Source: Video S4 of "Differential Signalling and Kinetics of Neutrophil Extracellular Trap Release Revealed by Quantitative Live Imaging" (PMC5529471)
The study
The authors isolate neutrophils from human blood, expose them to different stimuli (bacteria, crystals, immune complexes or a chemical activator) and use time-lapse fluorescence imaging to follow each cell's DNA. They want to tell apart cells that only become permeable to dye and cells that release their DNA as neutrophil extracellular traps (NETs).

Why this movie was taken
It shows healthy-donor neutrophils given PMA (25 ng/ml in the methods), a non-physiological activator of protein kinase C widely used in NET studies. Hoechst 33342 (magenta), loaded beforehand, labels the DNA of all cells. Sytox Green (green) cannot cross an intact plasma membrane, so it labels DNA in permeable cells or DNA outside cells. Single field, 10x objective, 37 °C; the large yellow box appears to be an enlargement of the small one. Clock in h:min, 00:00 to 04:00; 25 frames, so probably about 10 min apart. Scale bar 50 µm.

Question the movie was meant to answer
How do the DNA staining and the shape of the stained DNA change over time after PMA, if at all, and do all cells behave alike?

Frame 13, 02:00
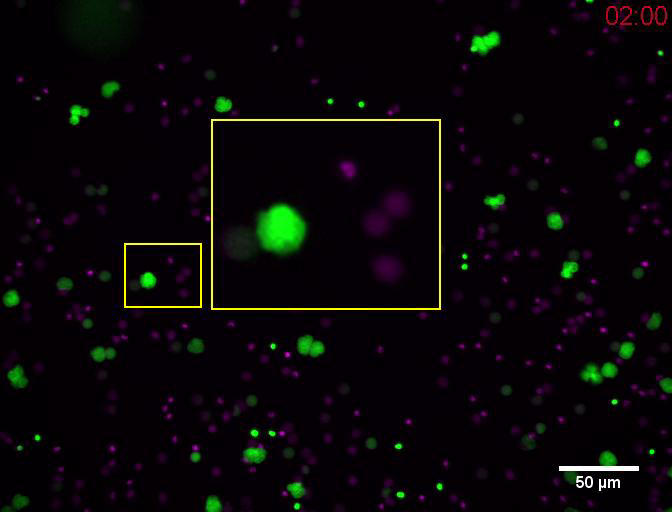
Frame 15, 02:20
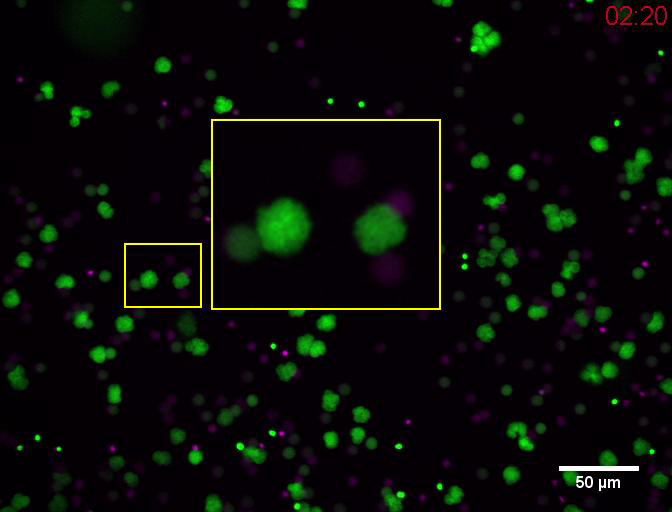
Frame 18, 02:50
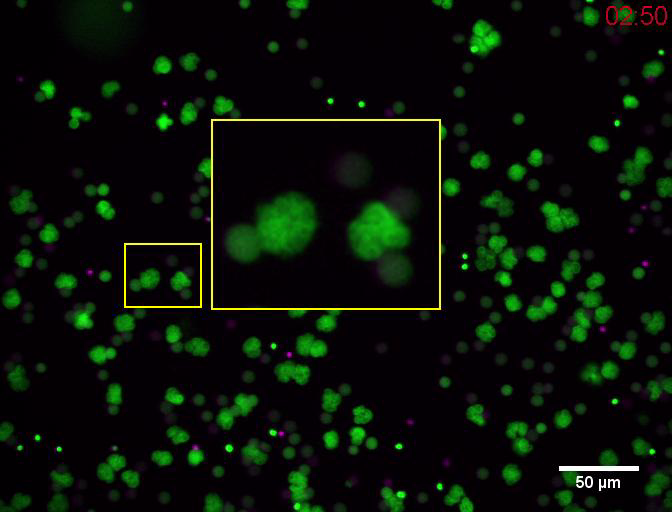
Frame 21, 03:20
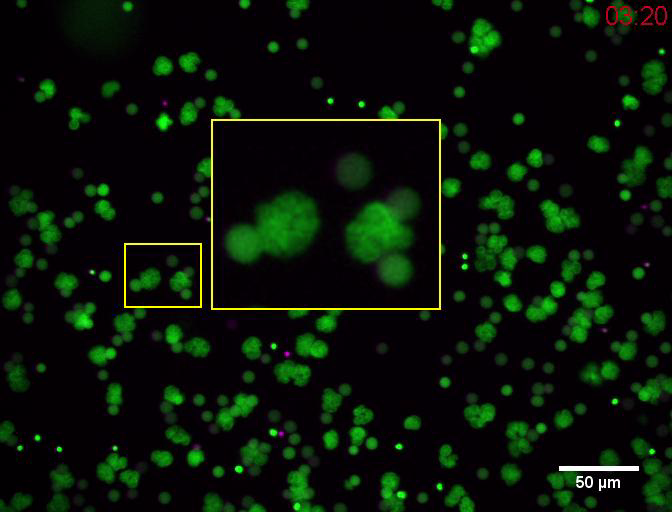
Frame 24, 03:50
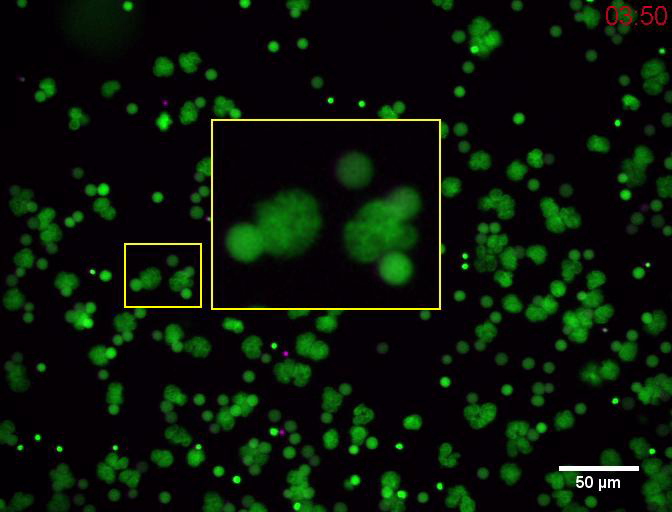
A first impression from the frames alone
Fate splits after chromatin swelling: some cells rupture abruptly, others leak for an hour or more with their DNA held at constant size. Seen: all the enlarged cells first round up, swell and dim in Hoechst. Two then become large, lobed Sytox-bright bodies within one 10 min interval. The other four stay smooth discs of about 7-8 µm whose Sytox keeps rising to 04:00. The leakers brighten at different rates although three began leaking within about 10 min of each other: the lower right one ends brightest and the upper one stays dimmer. Established: in PMA studies swelling chromatin is thought to push against a weakened cortex until the membrane ruptures. Inference: the split may come after decondensation, at the level of the cortex or membrane. A small persistent pore or partial repair would let dye in without releasing the chromatin pressure. Alternatives are non-NET lysis that also swells chromatin, or slow growth of Sytox binding sites rather than slow entry.

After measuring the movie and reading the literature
After swelling, neutrophils either burst or slowly leak
In one field of PMA-treated human neutrophils, cells swell their DNA at similar times and then divide: of 135 followed, 42 burst and spread their DNA within about ten minutes, while 56 kept it in a disc of fixed size and let dye in slowly until the recording ended.

The question was whether PMA-treated neutrophils that have swollen their chromatin split into two fates. What cannot be answered here is why: no membrane, actin or pore-size label exists for these cells.

The split is there. In the enlargement, 2 of 6 cells go from dark to a bright body within one 10-min step, and 4 become smooth discs whose dye climbs to the end. Of 135 isolated nuclei in the field, 42 burst, 56 leaked, 16 were compact dots and 21 could not be classed, mostly because a NET touched them. Largest jump and final area each fit two populations better than one, without using those classes. Both fates swelled at the same times, so they part afterwards. At most 2 of 80 slow leakers later burst, and bursting had nearly stopped by 02:50. Leakers were followed for only about 90 min, so later bursting is open.

Within the leakers, rates form one broad range that tracks starting Hoechst. They do not measure pore size: dye was only 4 nM, and discs gain while NETs dim.

Order of events was retested after subtracting each cell's own baseline. PMA discs swelled first in at least 40 of 49 under every cut-off tried, with essentially no dye at swelling. Live-bacteria and toxin discs already held about a quarter of their final dye. Against this, the order in those two movies changes with threshold, becoming even or reversed at some cuts, and an uncorrected low threshold had reversed the PMA result. So PMA swelling-first is firm for this field; the contrast is one of degree.

Most of the idea is already published. The source paper reports the same two classes for S. aureus, shows a membrane around the disc DNA in S. aureus and toxin, and finds no conversion over 13 h. It blames toxins. Its PMA pictures include discs, but only NETs are plotted. Published work also has PMA swelling until rupture, a permeable stage after swelling in E. coli experiments, and order that depends on stimulus.

What is left is narrow: in one PMA field and presumably one donor, over a third of followed cells swelled, then leaked, and did not release DNA while watched. No bacterial toxin was added, so that cause does not explain it. An arrested NET pathway, a slow stage of it, or a different death all remain possible. Membrane and citrullination labels on PMA discs, longer recording and excess dye would decide.

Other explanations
1. Discs are a stage before rupture on one pathway (gradual permeabilization, Trapalyzer citing Thiam). For: published sequence; 12 of 42 rupturers show one faint frame and 2 show more before the jump. Against: 28 of 42 show none, at most 2 of 80 leakers burst, and ruptures tail off while discs persist. A late or under-10-min stage is not excluded. About 20%.
2. A non-NET death that also swells chromatin. For: toxin discs reach the same area, 31 um2, and swelling alone does not prove a NET programme. Against: dye is absent at swelling in PMA and about a quarter loaded in toxin. Not excluded. About 15%.
3. Dye supply rather than entry. Methods give 4 nM Sytox, probably far below DNA binding sites (my estimate, well volume assumed). For: NETs lose 387 summed units per frame while discs gain 827, and total green flattens. Against as the cause of the split: NETs in the same field fill in 10-20 min and differ in size; later ruptures are not significantly dimmer (rho -0.23, p=0.14). Likely shapes leak slopes, so slope does not measure pore size; bleaching and NET spreading may also contribute.
4. Discs have lost the membrane and are only less decondensed. Membrane untested. Pre-Sytox swollen area is not smaller in leakers (25.6 v 22.4 um2 at swelling, p=0.008, no difference at later lags). About 5%.
5. Drift, focus or neighbours: unlikely.

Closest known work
Nearest: PMC5529471, the source (opened): same two classes, size rule and stability in S. aureus. Left as new: the counts and traces for PMA, and the order in which PMA discs swell then leak.
PMC6138659, Neubert 2018 (passages opened): PMA chromatin swells until the membrane ruptures, delay varying with cell size. Same first steps; no long-lived leaky fate in the passages read.
PMC10285529, Trapalyzer 2023 (passages opened): a 'permeabilized plasma membrane' class after nuclear envelope rupture with very varied Sytox, in E. coli stills. Nearly the same cell state and the same order; there a stage before NETs, not followed cell by cell.
PMC5423591 (passages opened): PMA swells first, ionomycin permeabilizes first. So stimulus-dependent order is known; a split within PMA was not found there.
PMC7132277, Thiam 2020: not available.
PMC10657445, NINJ1 and swelling: seen in search only, a lead.

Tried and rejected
Starting Hoechst sum (p=0.29) and swelling time (p=0.79) do not predict fate. Leak slope versus local Sytox: rho 0.21, p=0.13; fate versus local Sytox p=0.05, contaminated by the cell's own signal. Leak slope versus field position: none. Rupture brightness falling with time: rho -0.23, p=0.14, though the six earliest are brightest. Uncorrected Sytox threshold of 10 gave the opposite order in PMA (43 of 50 Sytox first); replaced by baseline-corrected tests over 15 cut-offs. Toxin and S1 order weakens or reverses with some cuts. One S1/S3 script failed and was rerun.

